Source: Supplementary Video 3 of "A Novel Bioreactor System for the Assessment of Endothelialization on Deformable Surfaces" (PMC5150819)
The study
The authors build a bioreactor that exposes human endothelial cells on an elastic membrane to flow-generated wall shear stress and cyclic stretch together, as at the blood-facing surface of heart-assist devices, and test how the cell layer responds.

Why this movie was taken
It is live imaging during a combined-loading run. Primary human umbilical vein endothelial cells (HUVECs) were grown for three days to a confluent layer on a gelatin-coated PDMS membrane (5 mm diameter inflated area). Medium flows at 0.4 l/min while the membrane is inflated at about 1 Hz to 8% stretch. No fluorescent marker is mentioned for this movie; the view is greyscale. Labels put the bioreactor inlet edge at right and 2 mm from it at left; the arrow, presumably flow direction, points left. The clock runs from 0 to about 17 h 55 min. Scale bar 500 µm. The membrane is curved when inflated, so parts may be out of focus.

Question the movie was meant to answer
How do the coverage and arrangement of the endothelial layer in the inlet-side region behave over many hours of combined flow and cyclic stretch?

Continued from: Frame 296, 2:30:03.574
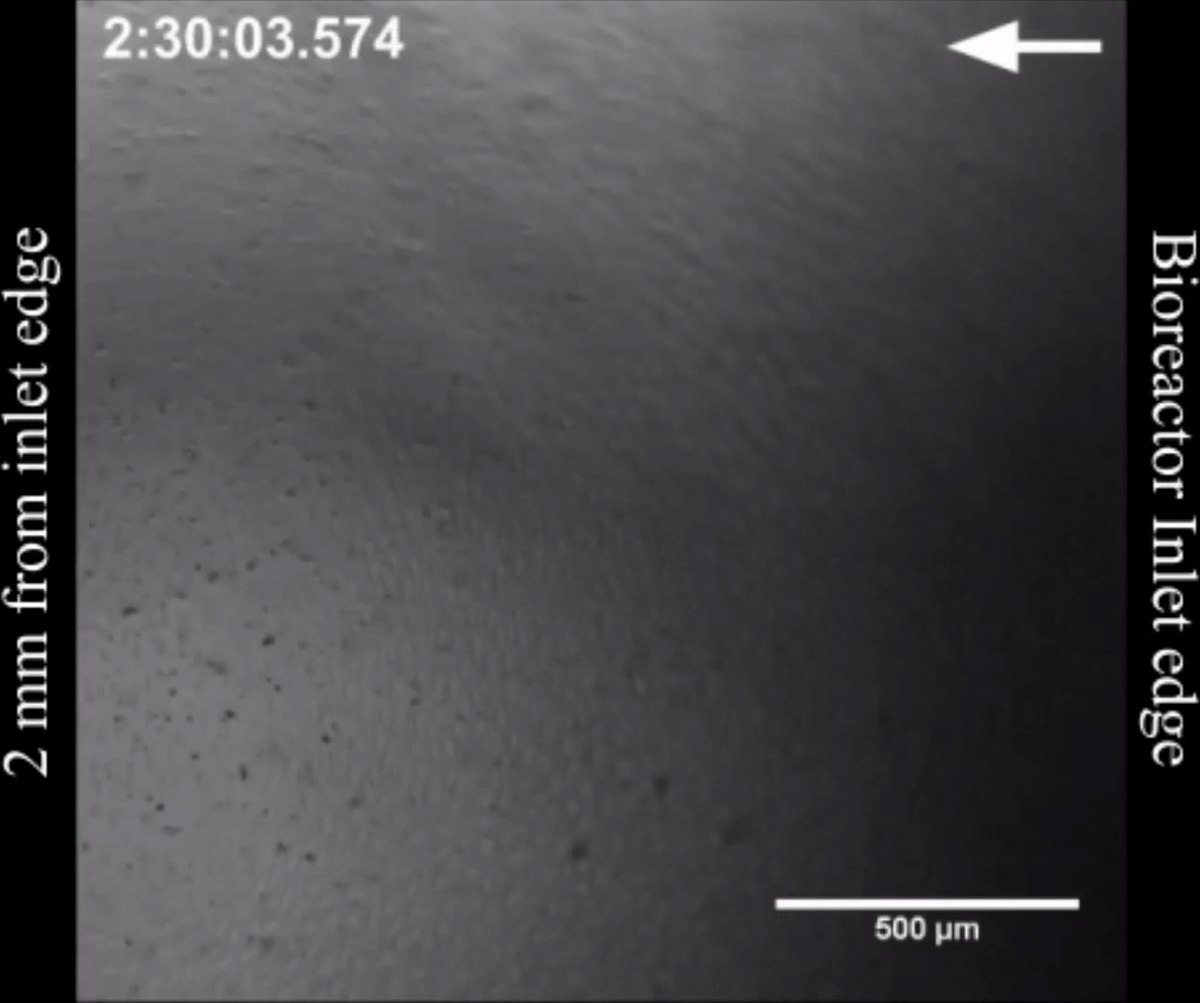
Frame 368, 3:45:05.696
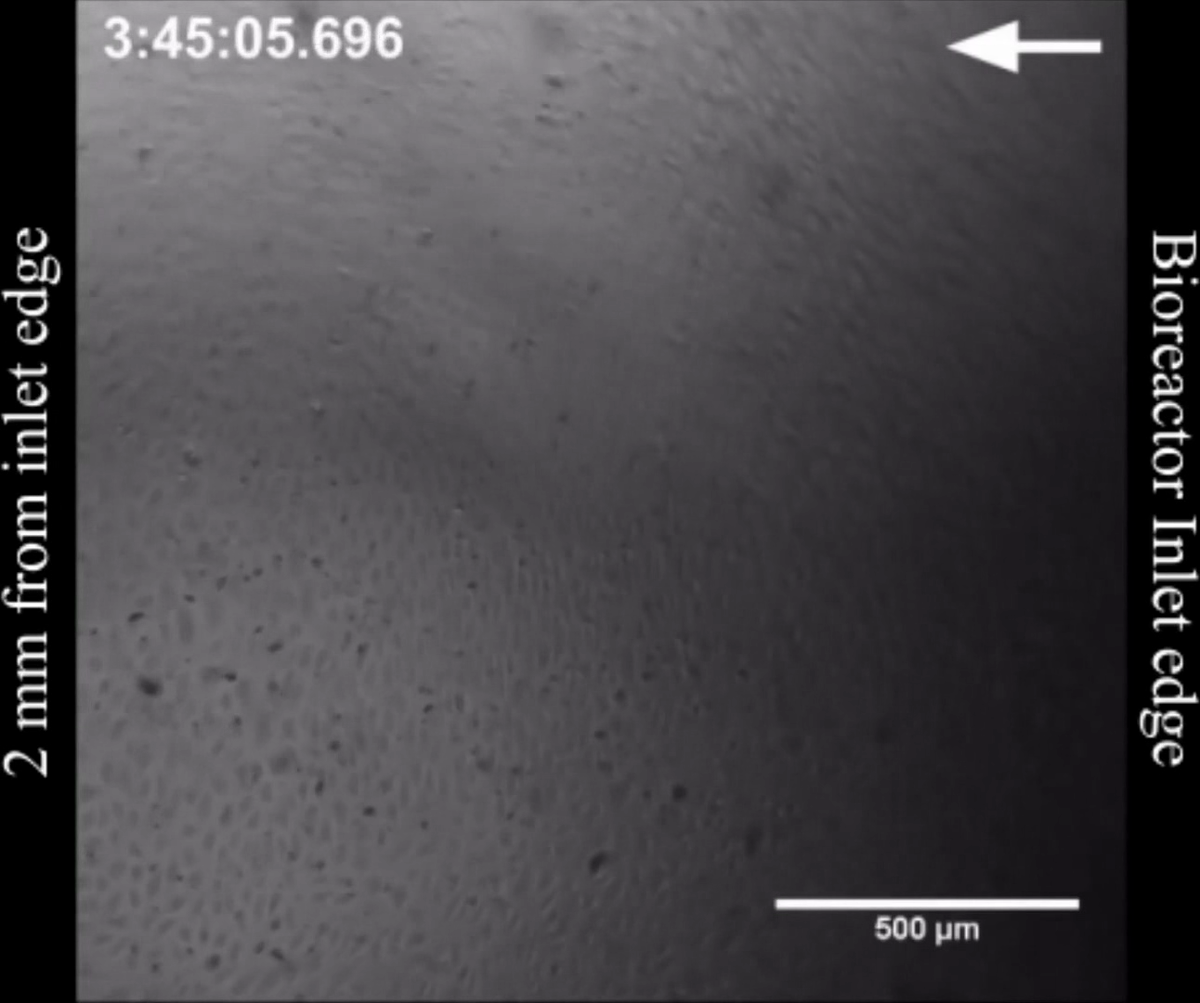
The endothelial layer is again caught more stretched, so the large recoil at 2:30 was largely elastic. Landmarks toward the inlet return about 30-45 µm upstream, those near the 2 mm end only about 10 µm, and upper and lower ones spread apart. The oval bodies reappeared within a third of a second, confirming that no cells had been lost.

With the ovals in focus, the downstream cells have clearly settled across the presumed flow. About three quarters of the elongated ones near the 2 mm end now lie within 30° of crosswise, against about a third when they were first clear in the opening hour, and they are also more elongated. Mid-layer cells are similarly steep. This is real rotation rather than inherited order: the lasting specks keep their places while the ovals among them turn. A flow or stretch response is likely, though this movie cannot say which.

A larger dark body appeared among the ovals by 3:20 and has stayed beside the same neighbours, probably debris or a detached cell clump, or a cell rounding up. A broad blurred patch also appeared in the upper inlet-side layer by 3:20 and remains, probably material lying out of the focal plane. No gap surrounds either.

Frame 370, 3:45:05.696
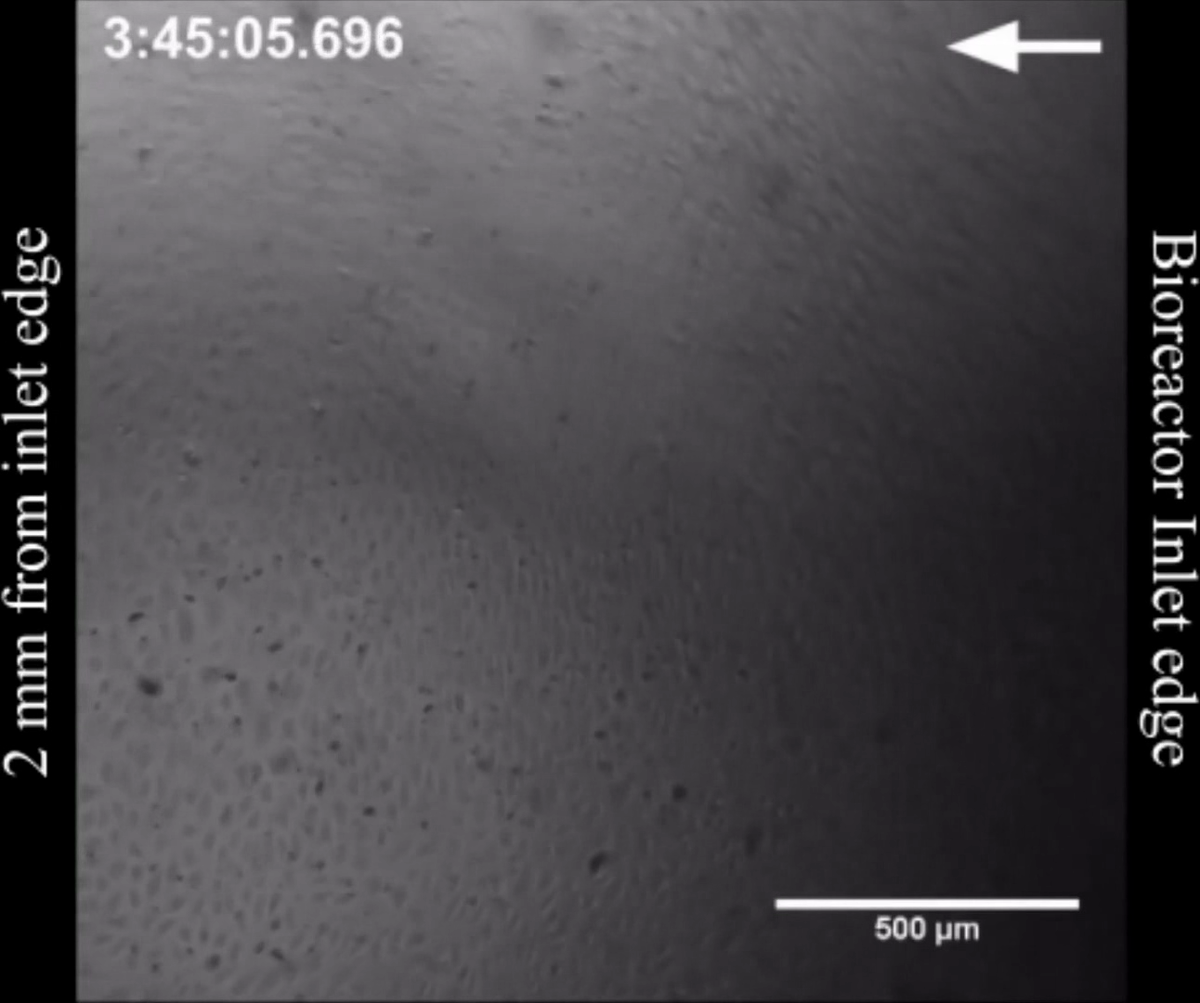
The endothelial layer shows no change here, because no time has passed: the clock reads the same to the millisecond, and every cell and speck sits where it was. This repeat adds no evidence about adhesion, stretch or reorientation, and its stillness does not mean that the membrane has stopped pulsing.

The held view does allow a comparison of regions. Cells in the upper inlet-side layer lie oblique to the presumed flow, while ovals in mid-layer and downstream stand nearly crosswise, so one sheet holds different local orientations at nearly four hours. Local differences in shear or strain could maintain them, and a single moment cannot separate these from inherited order. In the upper downstream layer, soft relief runs close to the flow axis with no bare patch evident, but its direction follows the oblique shading there, so it is a poor guide to cell orientation.

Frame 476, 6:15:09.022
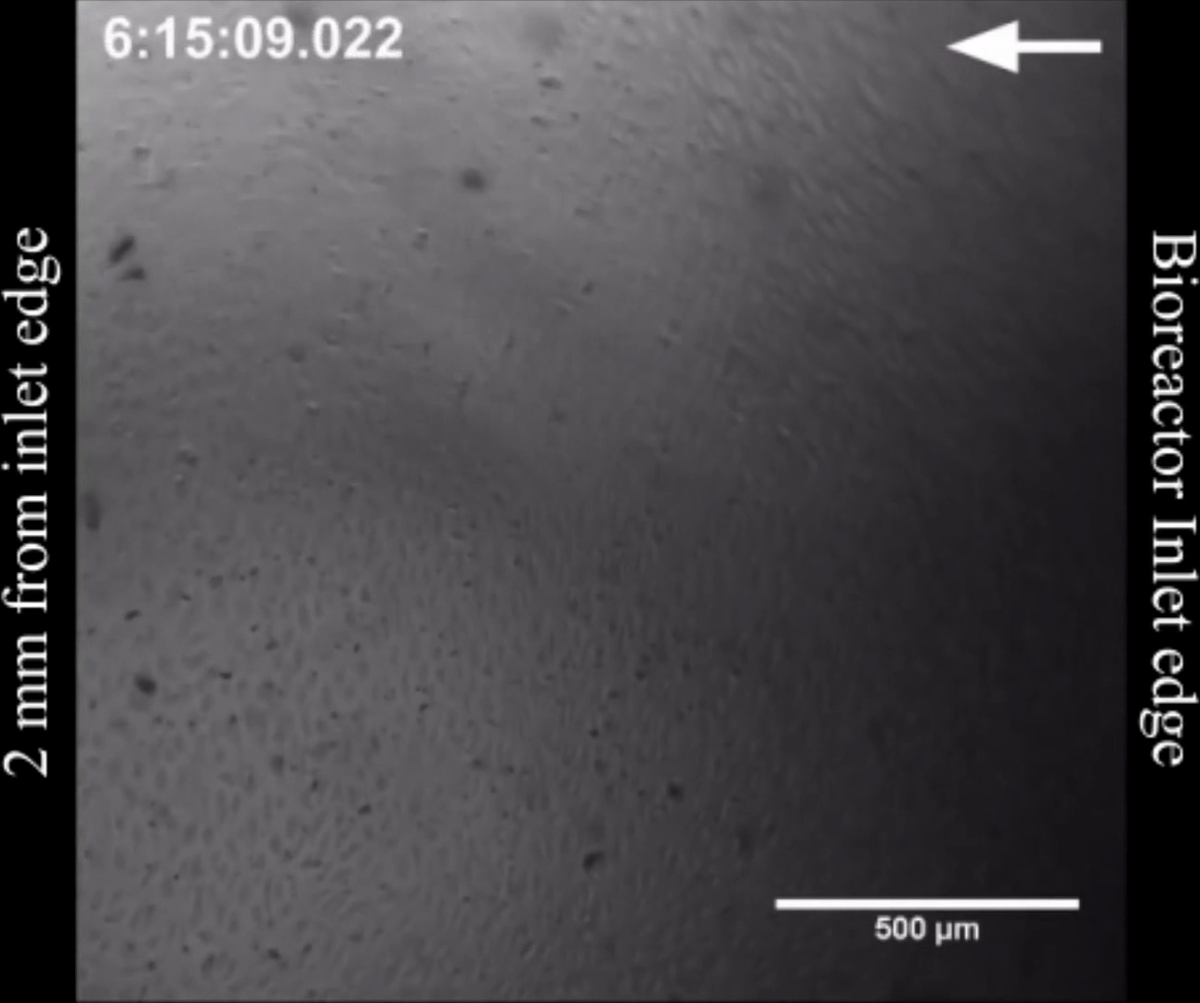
The endothelial layer keeps its crosswise arrangement and is unbroken where it can be resolved, after another 2.5 hours and about 9,000 stretch cycles. About three quarters of the elongated cells near the 2 mm end still lie within 30° of crosswise, as at 3:45. Their rotation has largely finished and the new order is being held. Mid-layer cells stay nearly crosswise and the upper inlet-side cells oblique. Lasting landmarks lie only about 5-12 µm farther downstream, less than the shift within some single cycles, so flow has not detectably dragged the sheet.

Material has also collected on it. Dark bodies appeared separately: a blurred one in the upper layer by 4:10, another at the 2 mm end by 5:00, and a pair above that by 5:50. All have stayed since, with no gap beside them. Their abrupt arrival and size, up to roughly 50 µm, suggest debris or detached cell clumps lodging, though rounded or dying cells remain possible. The earlier large body has persisted about three hours, making mitotic rounding unlikely.

In other HUVEC layers, high shear of 8 Pa gave crosswise alignment by 8 h and 1.4 Pa gave alignment along the flow (PMC9165505), so strong shear is a plausible cause here.

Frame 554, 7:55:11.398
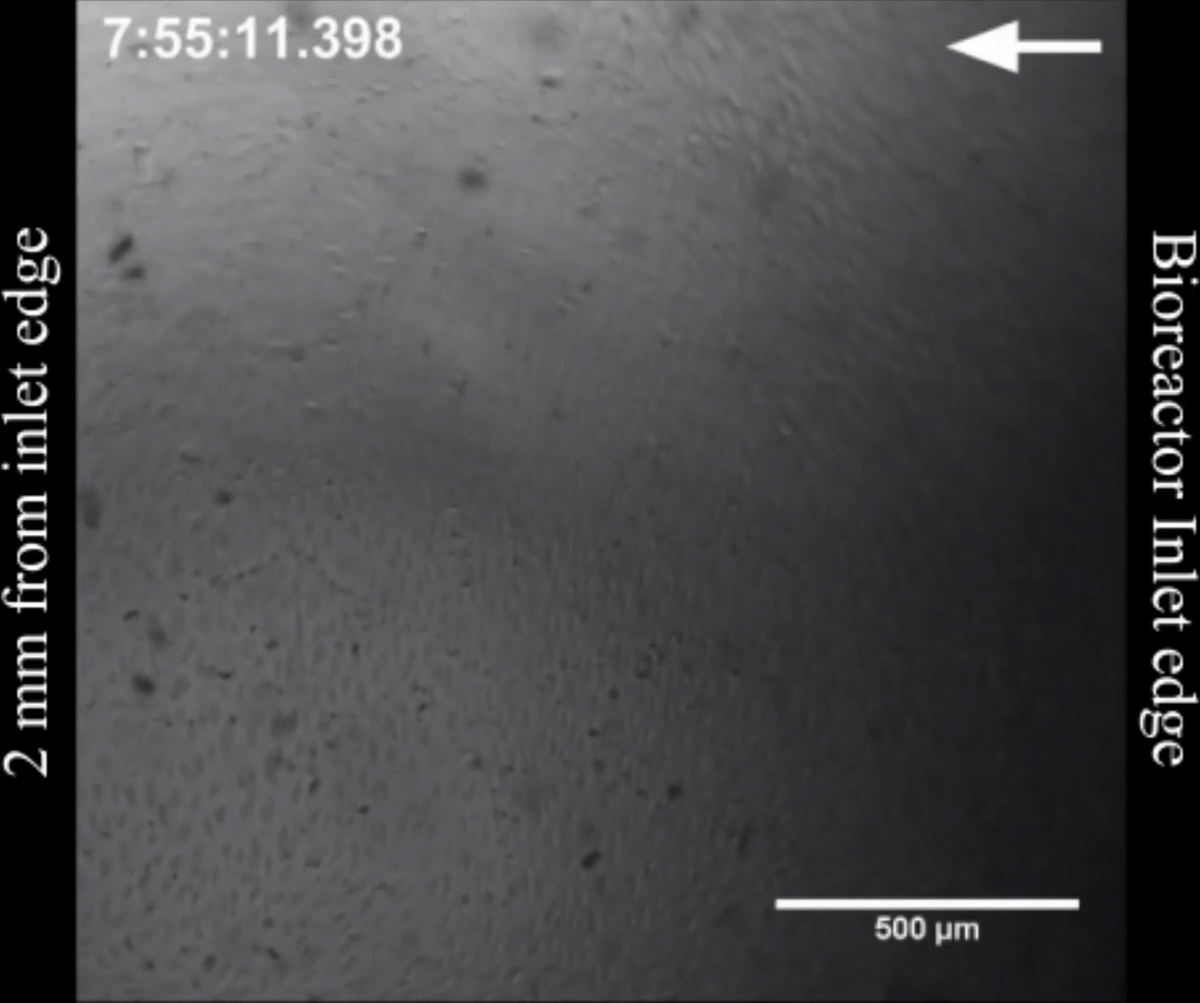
The endothelial layer has kept its grip and its crosswise order through another 100 minutes and about 6,000 stretch cycles. The membrane happens to be at nearly the same phase as at 6:15, so this is a cleaner comparison than most. Lasting landmarks across the layer return to within about 2-5 µm, leaving little room for flow-driven drag or collective crawling. Focal adhesions and junctions have probably been renewed in place, though neither can be seen.

More dark bodies have arrived: a blurred one beside the long-lived body near the 2 mm end by 7:05, then a compact one, about 25 µm, in mid-layer and a larger irregular one among the ovals by 7:55. The irregular one is probably debris or a lodged clump. The compact one could also be a single rounded cell, dividing or dying; whether it persists will help decide. No bare patch surrounds any of them.

Near the 2 mm end about three quarters of the elongated cells remain within 30° of crosswise, and mid-layer cells stay steep. The upper inlet-side cells keep their oblique slant, so the crosswise order is strong but regional.

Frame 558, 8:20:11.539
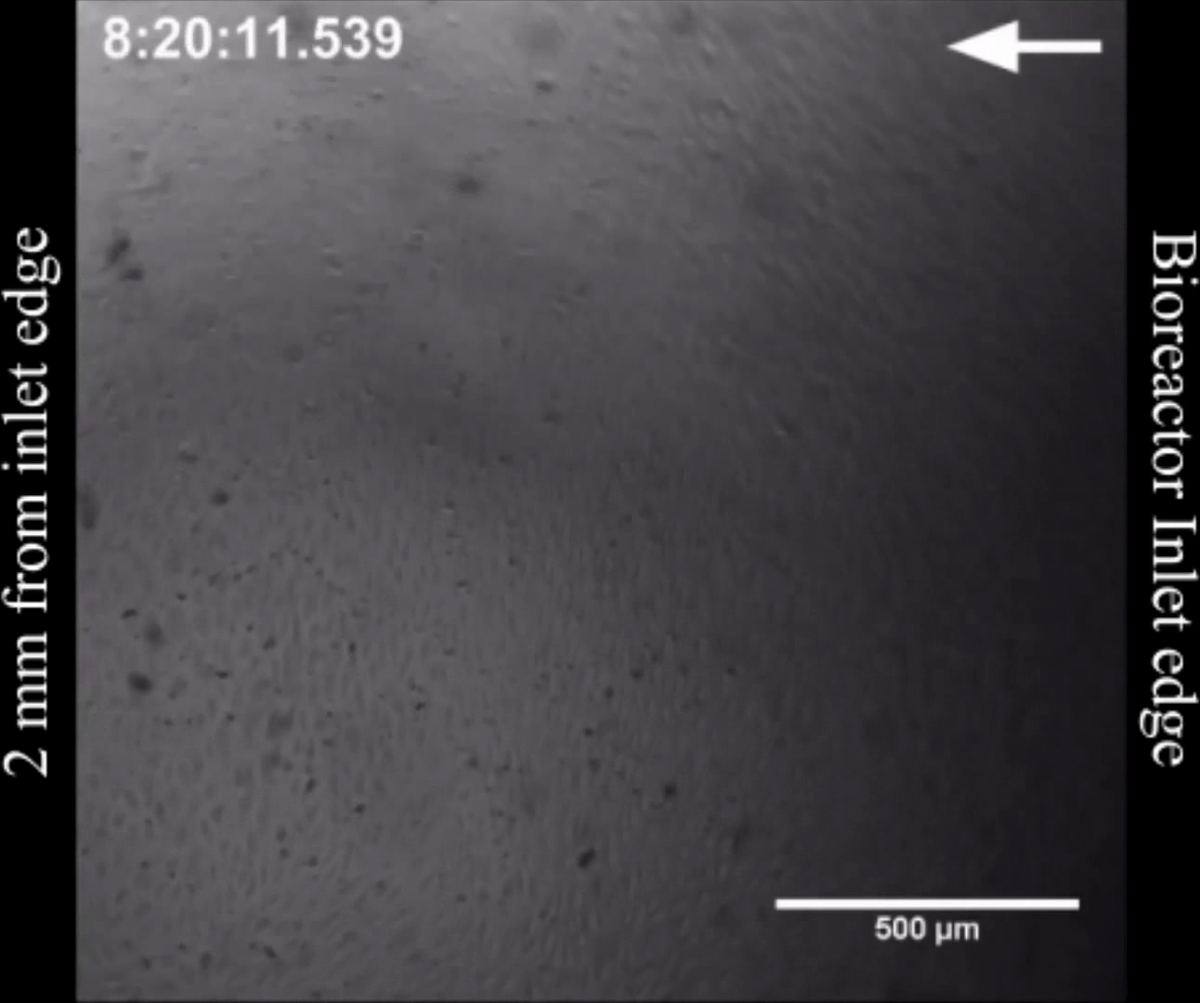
The endothelial layer stays attached and keeps its pattern through another 25 minutes and about 1,500 stretch cycles, probably now caught in a slightly more relaxed phase. Lasting landmarks sit about 3-5 µm farther downstream near the 2 mm end and 10-12 µm toward the inlet. Upper ones have moved down by roughly 5 µm and lower ones up by about 2 µm. That gentle convergence matches the membrane's recoil and lies within its normal cyclic range, so it gives no sign of drag or crawling.

The compact body and the large irregular one that had arrived by 7:55 are still beside the same neighbours. Neither has split or left a bare patch. Twenty-five minutes is too short to rule out a dividing cell, but steady persistence slightly favours lodged debris or a dying cell. A couple of mid-layer specks look more distinct and the downstream pair looks blurrier, which focus could explain.

The crosswise cells in mid-layer and near the 2 mm end, and the oblique ones toward the upper inlet side, keep their directions, with no further turn over this short interval.

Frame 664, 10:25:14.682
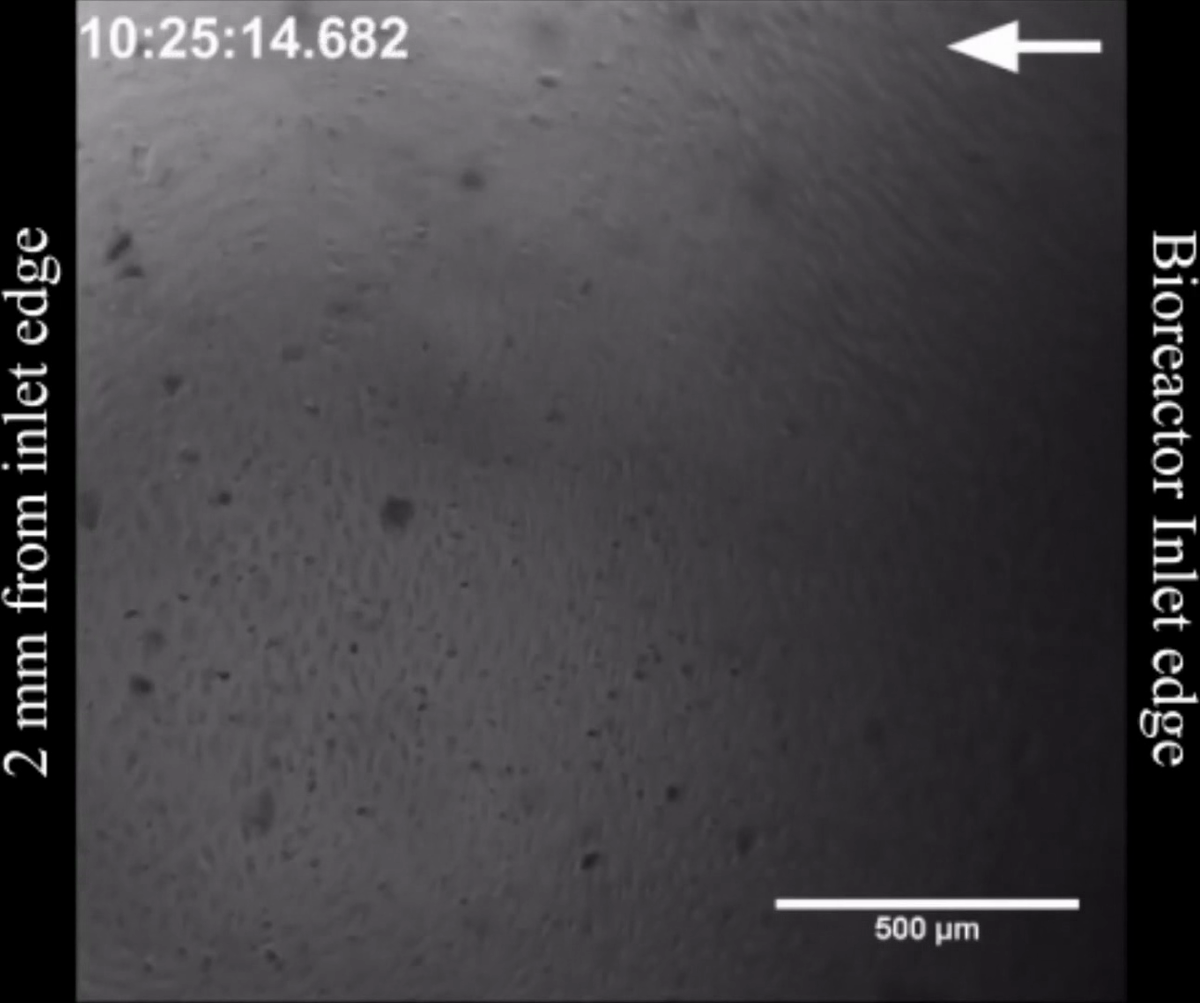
The endothelial layer remains attached and crosswise-ordered downstream after another two hours and about 7,500 stretch cycles, while more material collects on it. Lasting landmarks lie only about 2-8 µm nearer the inlet, with upper and lower ones slightly farther apart, so the membrane is probably caught a little more stretched.

A blurred body lodged among the downstream ovals by 8:45, just as a similar one about 150 µm away disappeared; it may have come loose and reattached, implying weak grip. Another body appeared in the upper downstream layer by 9:35 and stayed, and one about 50 µm across appeared only by 10:25. Sudden arrival and size favour debris or detached clumps over cells rounding in place, and no gap surrounds them. The compact body first seen at 7:55 has now lasted 2.5 hours, making mitosis unlikely.

Cells between mid-layer and the 2 mm end have tightened their crosswise order: about 80% of the elongated ones lie within 30° of it, against about two thirds at 8:20. They are also crisper, so focus may sharpen the figure slightly. The upper inlet-side slant persists.

